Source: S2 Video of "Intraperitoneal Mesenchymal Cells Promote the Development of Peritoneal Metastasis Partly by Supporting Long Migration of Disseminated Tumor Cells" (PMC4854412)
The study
The authors grow the human gastric cancer line MKN45 with or without intraperitoneal mesenchymal cells (PMC), cultured from patients' peritoneal lavage fluid, and measure tumour cell growth, apoptosis and movement.

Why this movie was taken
It is the co-culture condition; a companion movie shows MKN45 alone. 1x10^4 MKN45 and 1x10^4 PMC were seeded in a collagen-coated 3.5 cm dish. Transmitted-light greyscale, no fluorescent marker: MKN45 are the small bright cells, PMC the large adherent cells. The right panel is the field of view, with a frame counter (top right). Coloured crosses labelled P plus a number mark 16 randomly chosen MKN45; coloured lines are their tracks, drawn by software. The left panel is the software's graph of cumulative path length (mm) for each tracked cell against playback seconds, not real time; it is already complete in the first frame. Images were taken every 5 min, over 48 h according to the caption; the counter runs from about 50 to 502. No scale bar.

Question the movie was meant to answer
How do MKN45 and PMC each move when they share a dish at low density, and how does MKN45 position relate to PMC over time?

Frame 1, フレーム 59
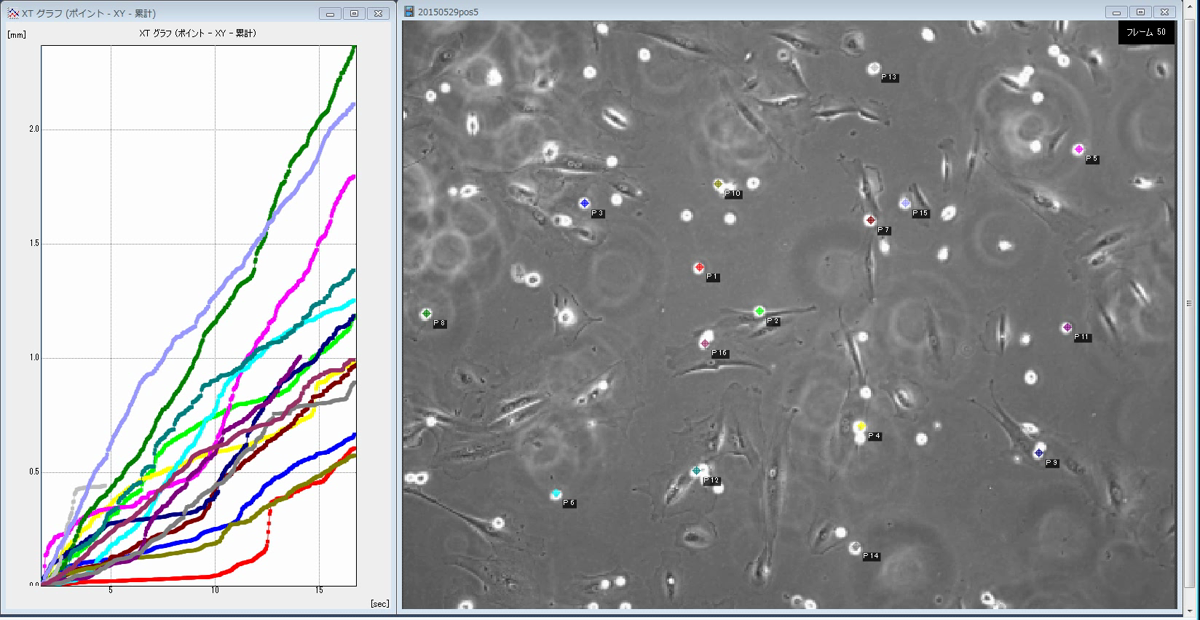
Two cell types share a collagen-coated dish and differ in how they hold the surface. The PMC have spread into spindles and broad sheets with long processes, as expected of mesenchymal cells gripping collagen through integrins and pulling themselves along by actin-driven protrusion. The MKN45 cells are round and phase-bright, so they are thick and barely spread; this poorly differentiated line is known to adhere weakly, and on bare collagen it probably gets little traction.

The experiment asks whether mobile PMC change where the tumour cells sit and how far they travel, whether by contact, by carrying or pulling them, or by secreted signals. At counter 50, roughly four hours in if counting began at zero, the populations are intermixed but sparse. Some MKN45 already lie on or against PMC (P2 on a spindle body, P7 at a cell's end, P9 and P12 alongside others), while P1, P5, P6 and P11 sit apart on open substrate. Pairs such as those at P4 and P16 could be recent daughters or cells that met. One frame cannot tell chance overlap from real adhesion. The finished graph shows very unequal path lengths to come, but cumulative path also counts jitter and passive transport, so it does not by itself show active migration.

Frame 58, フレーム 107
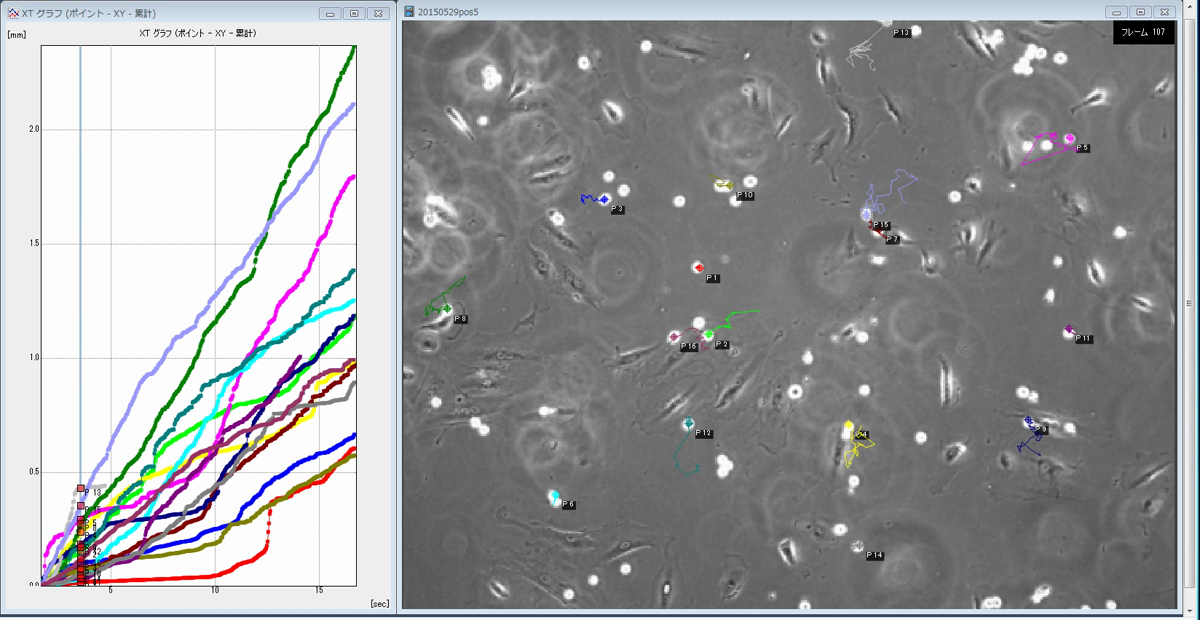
The PMC crawl and change shape continually, and the MKN45 cells that move most are mainly those in contact with them. Over about 4.75 h (counter 50 to 107) most PMC shifted, extending and withdrawing processes, while P1, P6, P11 and P14, mostly away from PMC, barely left their starting points. So simple drift of the medium is unlikely to explain the longer tracks.

P15 is the clearest case: it came to lie on a spread PMC, moved with it toward P7, then jittered there. P13, among PMC near the field edge, has the longest path (about 0.4 mm), though part of it is one abrupt step to the edge. P4 wandered back and forth around a PMC, and P2 left its spindle and now sits beside P16. The round MKN45 cells show no obvious leading edge, so they are probably being carried or tugged by adhesion to PMC, though crawling along the PMC surface remains possible. Contact is not permanent, since P12 now lies apart from its earlier partners.

P5's two early steps, about 0.1 and 0.06 mm within ten minutes, came just as it became two-lobed, and each left an empty site, so the cell really moved. Probably it had divided or caught a drifting cell, lost its hold and resettled beside another cell and a PMC. Adhesion to matrix weakens in mitosis in other cells (PMC10104879), and newly two-lobed MKN45 make similar jumps in the companion dish without PMC.

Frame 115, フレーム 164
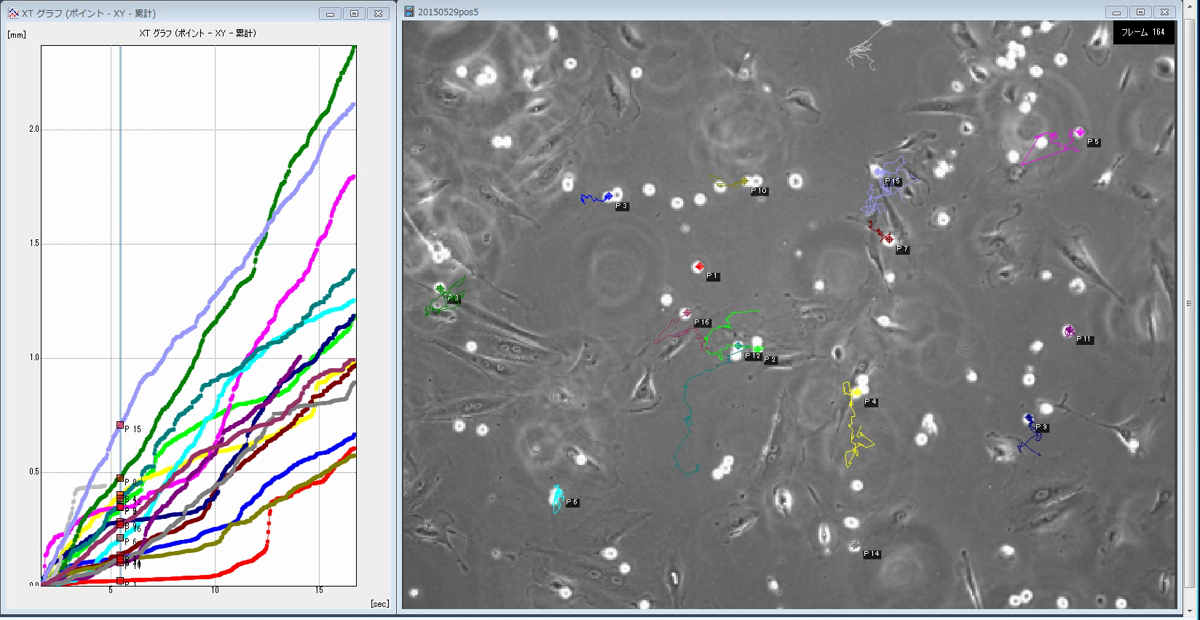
The PMC keep remodelling, and the tumour cells' fates diverge with how firmly they seem to be held. Over another 4.75 h, several PMC have lengthened into long spindles, some roughly parallel at one side of the field, which suggests stronger traction on the collagen. P15 reversed direction and jittered among the PMC processes between it and P7. Its path reached about 0.7 mm with little net displacement, which fits back-and-forth tugging better than directed migration.

P12 travelled far, through a region crossed by PMC, and ended beside P2, while P16 separated from P2. P4 advanced and now sits in a small group. PMC traction may be gathering these cells, though chance meetings or division could also contribute.

P9 refines the earlier reading: the PMC alongside it withdrew and P9 stayed put, so touching a PMC is not enough; probably only adherent contacts transmit force. P1 and P11 remain nearly still, and P5's abrupt steps have not recurred.

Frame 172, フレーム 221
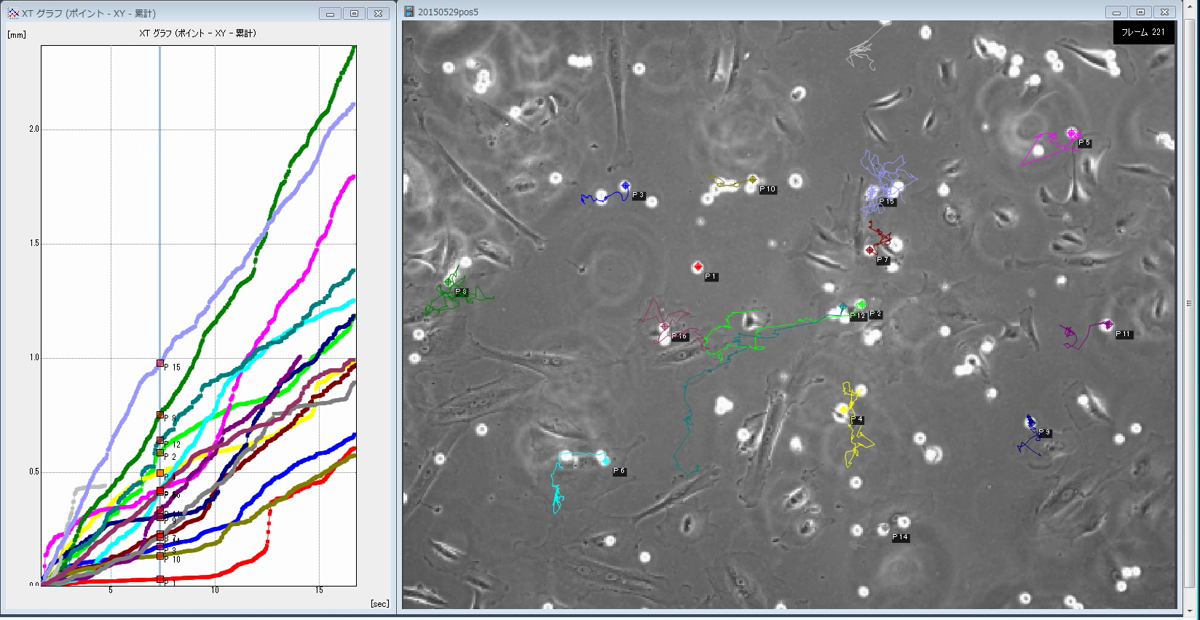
Two MKN45 cells that had barely moved, P6 and P11, started travelling, so immobility is a state these cells can leave rather than a fixed property. P6 set off as a broad PMC appeared around it and now lies with another tumour cell there, which fits capture by a passing mesenchymal cell. Its final sideways stretch is nearly straight, so a tracking switch to that neighbour is possible. P11 moved without an obvious PMC partner, so brief contact, its own crawling or a tracking error remain open.

P2 and P12 took nearly the same route across the dish, P2 leading and P12 catching up, and now sit together in a small group. Probably both were drawn along one PMC or its process, though the frames do not show the pulling itself. P15 kept shuttling around the PMC near P7, nearing 1 mm of path with little net gain. P1, still isolated, has not moved. P5 stays put although slender PMC processes now reach it, so again proximity alone does not move a cell.

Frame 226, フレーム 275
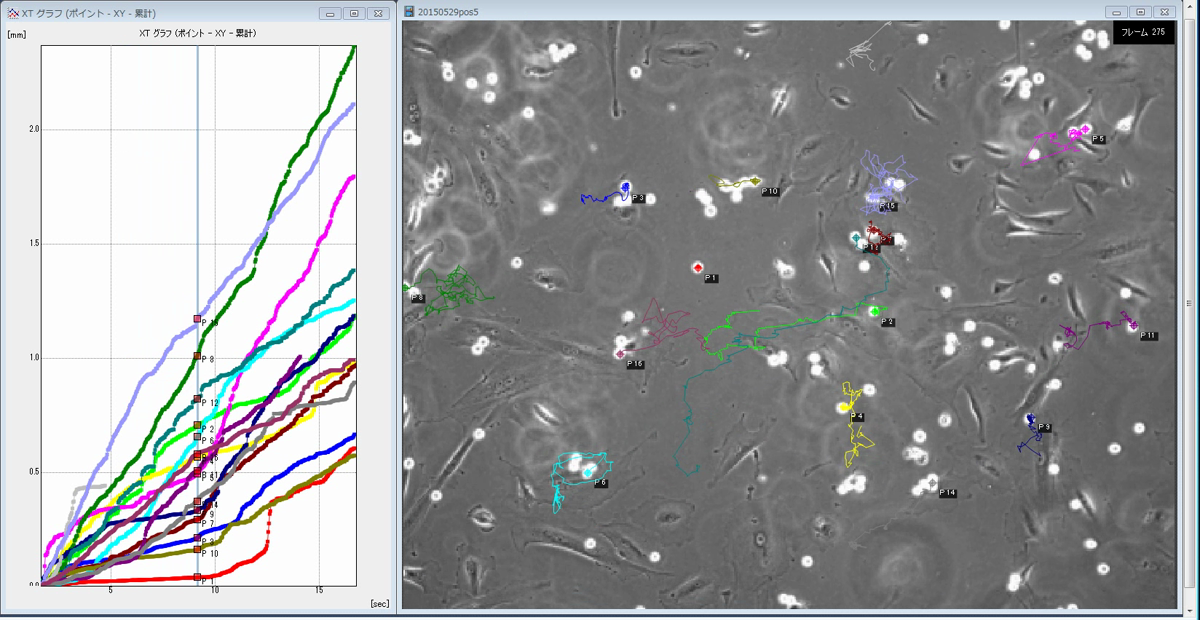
The PMC are redistributing tumour cells between small groups as well as gathering them. Over about 4.5 h, P12 broke from P2, travelled with other round cells toward P7 and joined the cluster there, while P2 stayed behind. The split suggests the two were held by different contacts, perhaps separate PMC or processes, rather than firmly bound to each other; the pulling itself is still not visible.

P6 circled the body of the broad PMC it met earlier, travelling with its partner right round the nucleus, about 0.25 mm, while that nucleus stayed nearly in place. That strengthens the capture reading but not simple carriage by a crawling cell: P6 either crawled over the PMC or was moved by flow of its surface. P15 and P8 likewise gained path mostly by shuttling, although P8 has now reached the field edge.

P4 has barely moved since the long PMC beside it withdrew, consistent with loss of pulling. P1, still isolated, remains still. P14 shifted with its neighbours beside a PMC, and small clumps near P14, P10 and below P4 look larger, through gathering, division or both.

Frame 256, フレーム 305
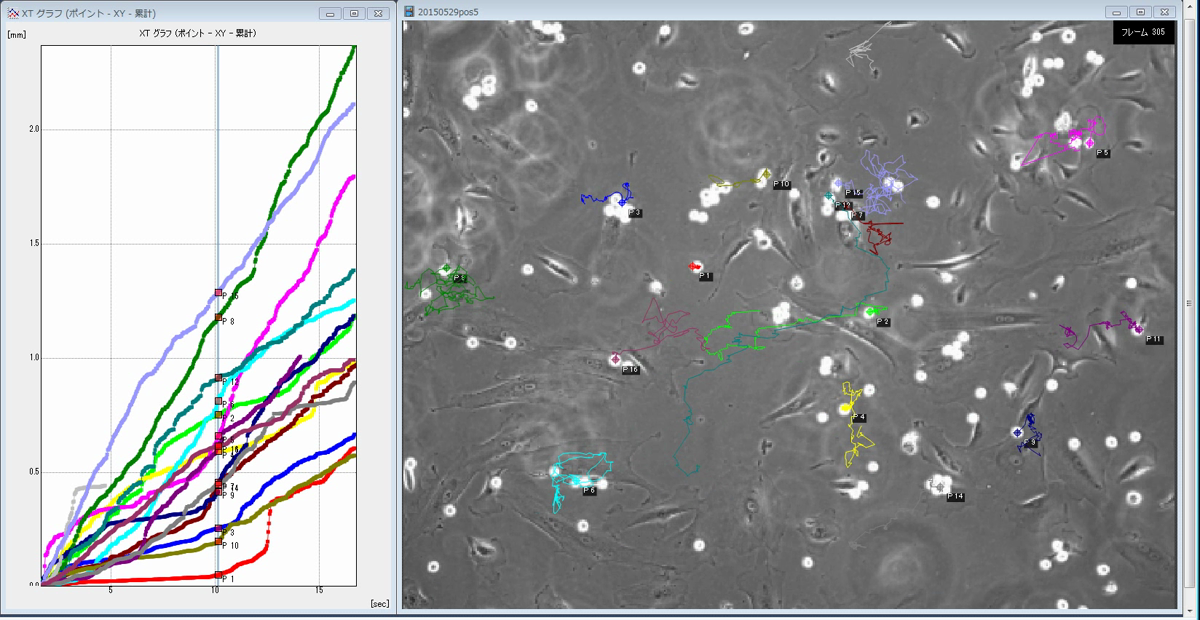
Tumour cells from separate contacts are being drawn into one shared PMC neighbourhood. Over about 2.5 h, P12 and then P15 shifted to the same side, and P7 joined them where PMC bodies and processes now lie among the round cells. The shared direction is what one contracting or crawling mesenchymal cell carrying several adherent passengers would probably produce. P7's straight sideways excursion and return is a tracking error, because its mark sat on bare surface for part of that time while the round cell stayed put; its new position is reliable, its added path is not.

P9 stayed nearly still until a PMC came against it, then was displaced late in the interval and ended beside that spindle. This fits a contact that became mechanically effective, either by pushing or by adhesion and pulling. P5 has resumed shuttling among PMC, so its earlier stillness was temporary.

P2, P4 and P16 hardly moved, and isolated P1 made only a slight shift. Mobility thus remains local rather than dish-wide, though a secreted signal could still contribute.

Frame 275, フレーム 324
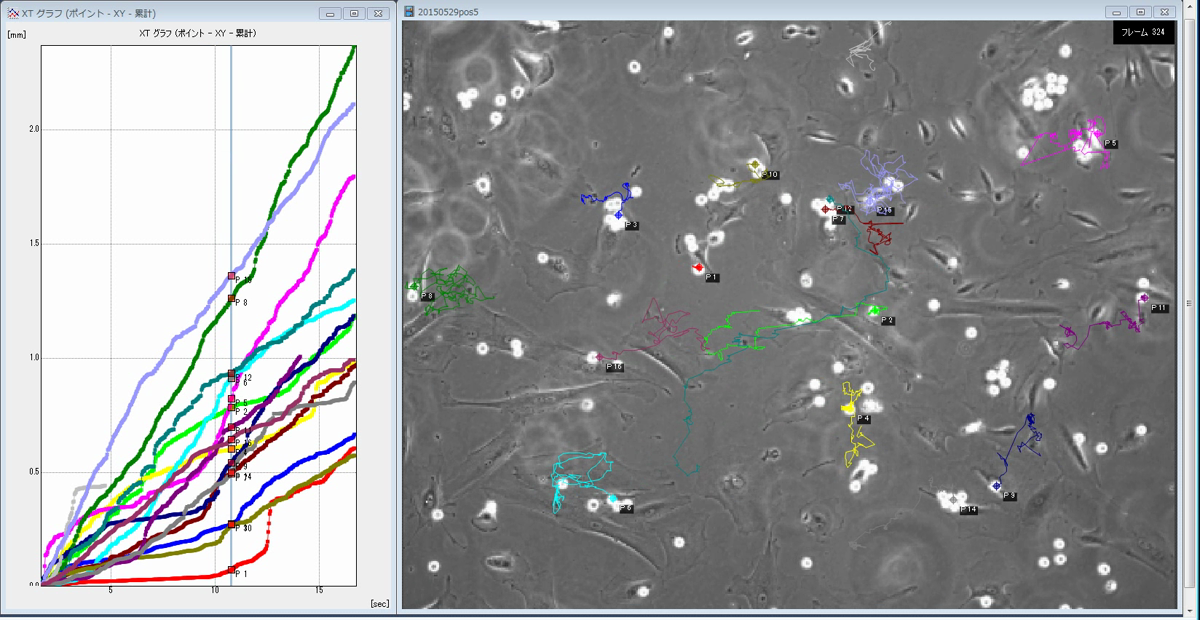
The shared neighbourhood around P7 has already come apart: over about 1.6 h P15 turned away from P7 and P12 and went back onto the PMC-occupied patch it had shuttled over for hours, while P7 and P12 stayed. This weakens my earlier reading of one mesenchymal cell carrying all three; P15 more likely has a separate, or weaker, hold there.

Nearby, the round cells beyond P5 changed from a scattered chain into a compact clump of about ten. Separate cells drew together faster than division could explain, so gathering dominates; PMC bodies lie among them and probably pull beneath or beside them, with tumour cell adhesion perhaps holding the clump. P5 also joined a tighter small group.

P9 moved about 0.1 mm toward the P14 clump with the nucleus of a broad, flat PMC beside it most of the way, so it is probably carried by that cell rather than still displaced by the earlier spindle. P1, isolated until now, hardly moved, but tumour cells and what looks like a slender PMC have reached it. P2 and P4 remained almost still.

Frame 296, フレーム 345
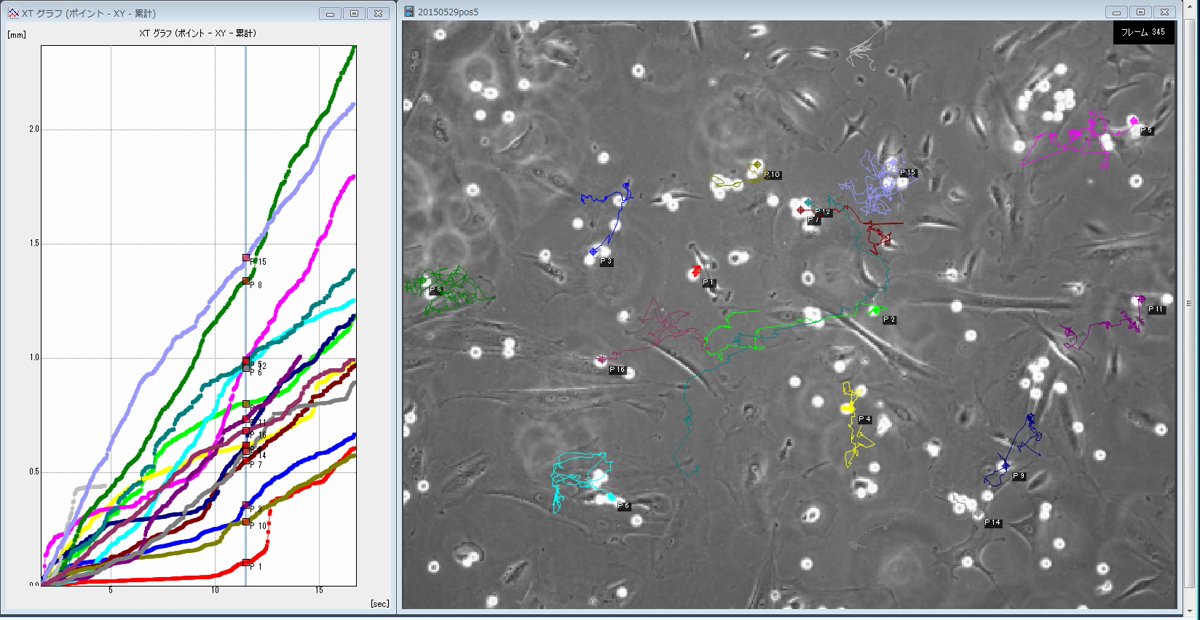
A lengthening PMC takes P5 outward at its tip. Over about 1.75 h, P5's group opened beside a PMC that stretched into a long spindle; P5 stayed at the spindle's advancing end, and its neighbours then followed, adding roughly 0.2 mm to P5's path. The matching direction makes transport by the PMC more likely than independent crawling.

The clump beyond P5 loosened into an arc and parted into two subgroups, a bright PMC spindle lying along one of them, so my earlier picture of adhesion holding it compact needs softening: tumour cells probably bind one another weakly, and PMC pulling can rearrange them. A group between P2 and P9 strung out along a slender PMC, then bunched again farther along, as expected if several cells share a moving or contracting process. Crawling along it remains possible.

P3, quiet until now, travelled with its neighbours as they spread into a short line. P9 turned back from the P14 clump, so its earlier approach was not sustained attraction. P1 shifted only slightly although PMC and tumour cells passed close by it; P2, P4 and P16 stayed nearly still.

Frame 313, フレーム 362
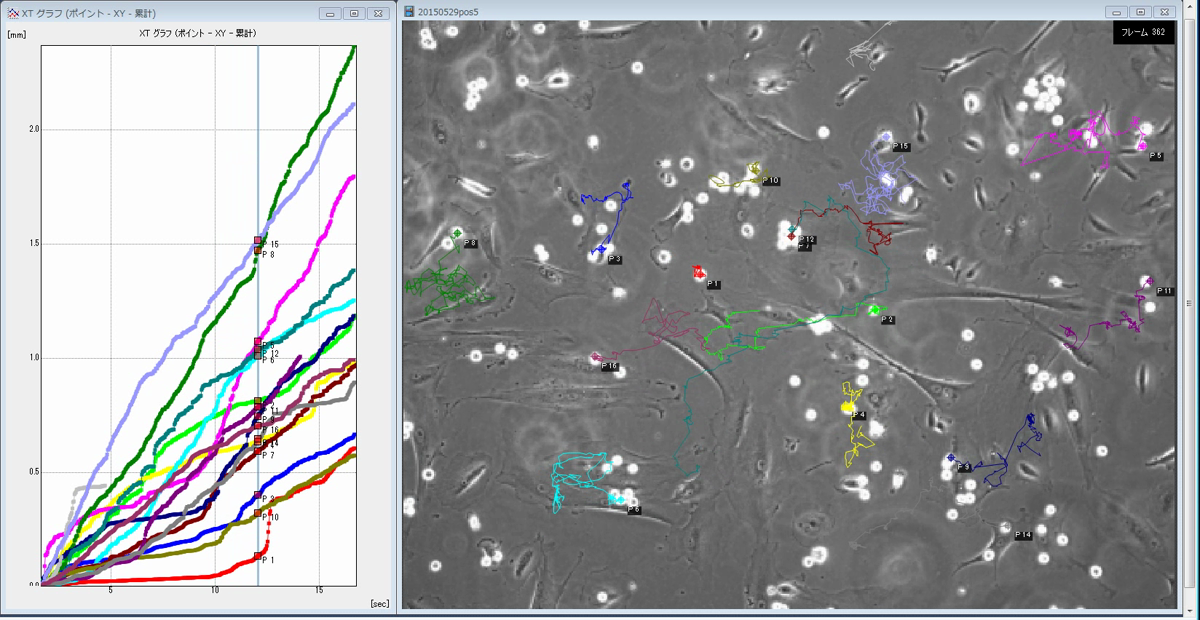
Individual MKN45 cells are changing groups while the PMC keep passing between them, so a tumour cell's surroundings last only an hour or two. Over about 1.4 h, P8 left the patch it had shuttled over for many hours and moved outward, adding roughly 0.13 mm, probably by attaching to a different PMC or process, though the handover is not visible. P9 crossed toward the cells that had lain beside P14, while P14 shifted the opposite way with other neighbours. P7 and P12 moved together with their cluster, which fits a shared mechanical hold, and the arc beyond P5 drew back into a compact clump.

P1 is the useful exception: slender PMC stretched alongside it, changed shape and moved off, yet it was displaced only slightly. This contact apparently transmitted little force, either because adhesion to the PMC was weak or because P1 is held to the collagen. P2 likewise stayed put beside long spindles that remodelled nearby.

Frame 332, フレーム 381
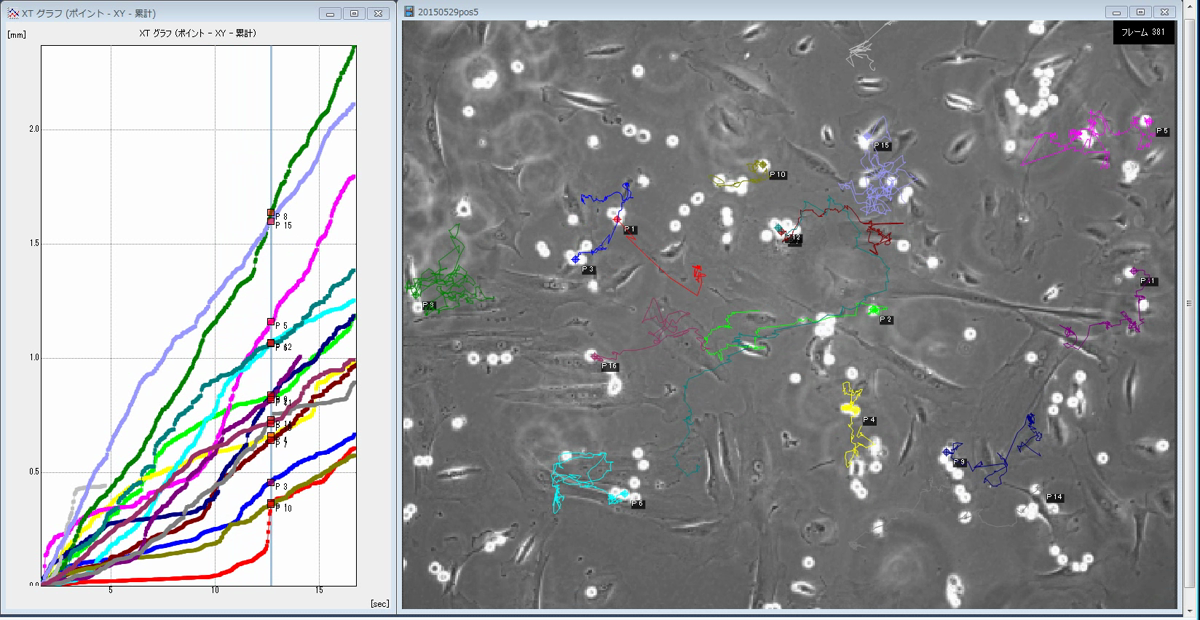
A branched PMC is carrying several tumour cells as it crawls, the clearest sign of transport so far. Over about 1.6 h P14 stayed at its edge as the PMC advanced and put out an arm toward P9's side. Round cells near its trailing process gathered into a small group and followed, closing on the cell body. Probably they adhere to the PMC and move with its contracting process and body, though some crawling along it cannot be excluded.

P1 finally left its long-held place. First it became two-lobed where it sat, with the tip of a slender PMC process touching it; within about half an hour the pair then moved together, about 0.2 mm and almost straight, to cells near P3. Its old site is empty and the process tip stayed there, so this is neither a tracking switch nor a pull by that process. Probably P1 divided, or caught a drifting cell, lost its hold and drifted until it lodged against other cells; a shove from the process is also possible. Freshly doubled MKN45 jump in the same way in the companion dish without PMC.

P8 reversed and returned to its old patch, undoing its outward trip. The clump beyond P5 reopened into an arc, while P2 and P4 stayed still.

